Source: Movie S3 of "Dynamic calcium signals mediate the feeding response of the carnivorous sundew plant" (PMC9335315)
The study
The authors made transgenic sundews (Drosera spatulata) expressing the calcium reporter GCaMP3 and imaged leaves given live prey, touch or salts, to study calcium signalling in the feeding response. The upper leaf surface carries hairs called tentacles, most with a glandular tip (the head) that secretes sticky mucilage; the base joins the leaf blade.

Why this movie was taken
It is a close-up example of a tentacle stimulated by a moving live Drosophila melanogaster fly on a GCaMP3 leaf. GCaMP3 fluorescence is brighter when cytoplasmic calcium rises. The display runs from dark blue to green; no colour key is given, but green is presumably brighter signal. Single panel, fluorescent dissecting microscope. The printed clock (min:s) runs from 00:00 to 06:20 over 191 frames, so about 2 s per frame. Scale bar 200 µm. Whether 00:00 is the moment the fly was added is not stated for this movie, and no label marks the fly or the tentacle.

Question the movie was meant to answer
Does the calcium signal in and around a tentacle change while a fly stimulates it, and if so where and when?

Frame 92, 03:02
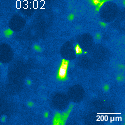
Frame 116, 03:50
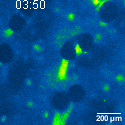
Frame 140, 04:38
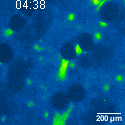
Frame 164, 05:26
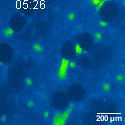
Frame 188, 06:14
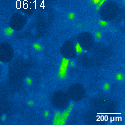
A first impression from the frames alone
The signal around a gland is broad and weak first, then becomes a compact bright core. Frames: in close-up, the patch outside the paired heads is wide and weak with a lower lobe at about 03:36-04:08, then a compact core brightens at about 04:20-04:38. The patch beside the stalk shows the same order later: broad and weak at about 04:20-04:30, compact and bright from about 04:42 onward. Two structures, roughly half a minute apart, repeat the sequence. Inference: the cells around or beneath the gland may respond first as the blade front arrives, and the gland's own cells follow with a stronger, longer transient. That would make the gland a delayed receiver of the blade signal and not just part of the front. The cells are not resolved, so this is only a possible internal order.

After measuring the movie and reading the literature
Some small sundew leaf glands answer waves late
As a slow calcium wave set off by a fly crosses a sundew leaf, bright spots that are probably small glands often light up only after it has passed: in one movie all eight brightest scorable spots did so, about 35 to 95 seconds late, but in the movie first examined the result is mixed.

A sundew blade carries, besides its tall tentacles, small bright spots that are probably sessile glands. The first reader saw two of them turn from broad and faint to compact and bright, and guessed that the gland answers after the blade.

The limits come first. When I picked spots only by resting brightness and let the program find the wave, the main movie did not differ from random blade points: 1 of 8 spots lay beyond the random range, and two bright spots did not lag the paired wave at all. Nothing here identifies the cells or shows cause.

The sequence itself is real in both patches named. Beside the paired heads the blade reaches half its rise at frame 118 and the core at 128; beside the stalk the frames are 119 and 140 (close-ups). Much of the broad stage is the slow wave crossing the blade. The first patch also has a separate early lobe, the second a short diffuse stage. The first patch's lag, however, is within the random range of the automatic test.

The stronger case is the movie of an untouched tentacle, sm04. There, under the same unselected test, 10 of 22 spots exceed the random limit, and all 8 of the brightest scorable ones fire 17 to 47 frames late, with the core almost flat while the blade is near its peak. The brightness cut was drawn after seeing the data; the fainter spots are mixed. My earlier hand-picked set of 14 gave median lags near 40 s and a tight link to front arrival, but it left out the two non-lagging spots. A third movie with coarse timing was only weakly in favour.

In a fast salt-induced wave, 499 spots rise in the same frame as the blade and more strongly. So the reporter can follow quickly, though leaf, microscope and stimulus differ.

The best reading is that some small glands are late, strong responders to the slow wave. A slow climb through gland cells, a barrier at the neck, a threshold, or a later wave could each explain the wait; several waves cross some sites, and two sm04 spots might belong to a second one.

The source paper measures the tentacle and blade signals and shows these spots brightening in Fig. 1B, without comment. The nearest known work has Arabidopsis hairs starting such waves; I found no report of glands following one. Confocal traces of identified glands, neck and blade would decide it.

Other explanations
1. Blade front passing behind an unchanged gland: about 0.05 for the bright sm04 spots, where cores are at 7% or less of their rise with the blade near peak. It explains most of the broad weak phase, and could explain the small lags of A and A2, which lie within the random range.
2. Focus or display change: about 0.03. Spots without a core event stay near level and spots fire at different times.
3. Slow GCaMP3 kinetics or saturation in dense gland cytoplasm: about 0.07; onset itself is late and fast-wave spots keep up.
4. Slow climb of the same wave into a raised gland: about 0.2 as the whole cause; 17-47 frames at 2 um/s would need about 70-190 um, taller than a small gland should be (inference, height not measured).
5. Response to a later wave or another cue: about 0.25. Several fronts cross D, E, d and h; measured to the nearest front, d is -31 and h -14, i.e. ahead of a second front. b, c, f, g, e and j have one clear front ahead of them.
6. Spots are not sessile glands: about 0.15.
7. Selection by me of late responders: real in the main movie, where the unselected test removes the effect; not enough to explain sm04.

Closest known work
Nearest opened: PMC8904797 (passages), Arabidopsis: flicking a trichome sends a 1.0 um/s concentric GCaMP3 wave into the leaf. Same: a slow wave from a leaf hair. Different: hairs are the source, not late receivers. 
PMC9335315 (opened): these movies; slow wave reported, small spots and lag not.
PMC10511701 (passages): touch calcium starts in trichomes; again the source.
PMC8857258 (passages, Venus flytrap): trap calcium waves; no gland lag in the passages retrieved.
PMC8523503 (passages): small glandular trichomes exist on the Drosera blade and stalk; tentacle heads have sealed endodermoid walls with plasmodesmata; no calcium imaging in the passages.
PMC10181276, PMC7963481: abstracts only.
Left as new: spots that may be small glands responding after the slow front, 8 of 8 brightest scorable in one movie. Open-access search only.

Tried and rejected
Unselected test, main movie: no difference from null, 1 of 8 beyond it. Nearest-front test: random points already lag by a median 4-5 frames, so small lags mean nothing; main movie 6 of 11 spots lag 6 or more against 50% of null; sm04 17 of 35 against 40%; 4 sm04 and 2 sm03 spots are ahead by 4 or more. Fixed-window ring test: wide null (22-30% lag 7 or more), A and A2 inside it. Whole-window peak picking was confused by repeated waves; in it the spot at y86,x42 lagged by only 3 frames. Core against latest ring sector: inconclusive, since gland light spills into sectors; several sm04 spots precede their latest sector. Collar versus core: collar leads by 1-8 frames in 13 of 14 and trails by 2 in h, but the collar mixes blade and gland light, so neck-before-core is not established. sm02: weak. A3 and C, which do not lag the paired wave, had been left out of the hand set; that omission favoured my reading. Correction to the first version: the collar range was given as 0-10.

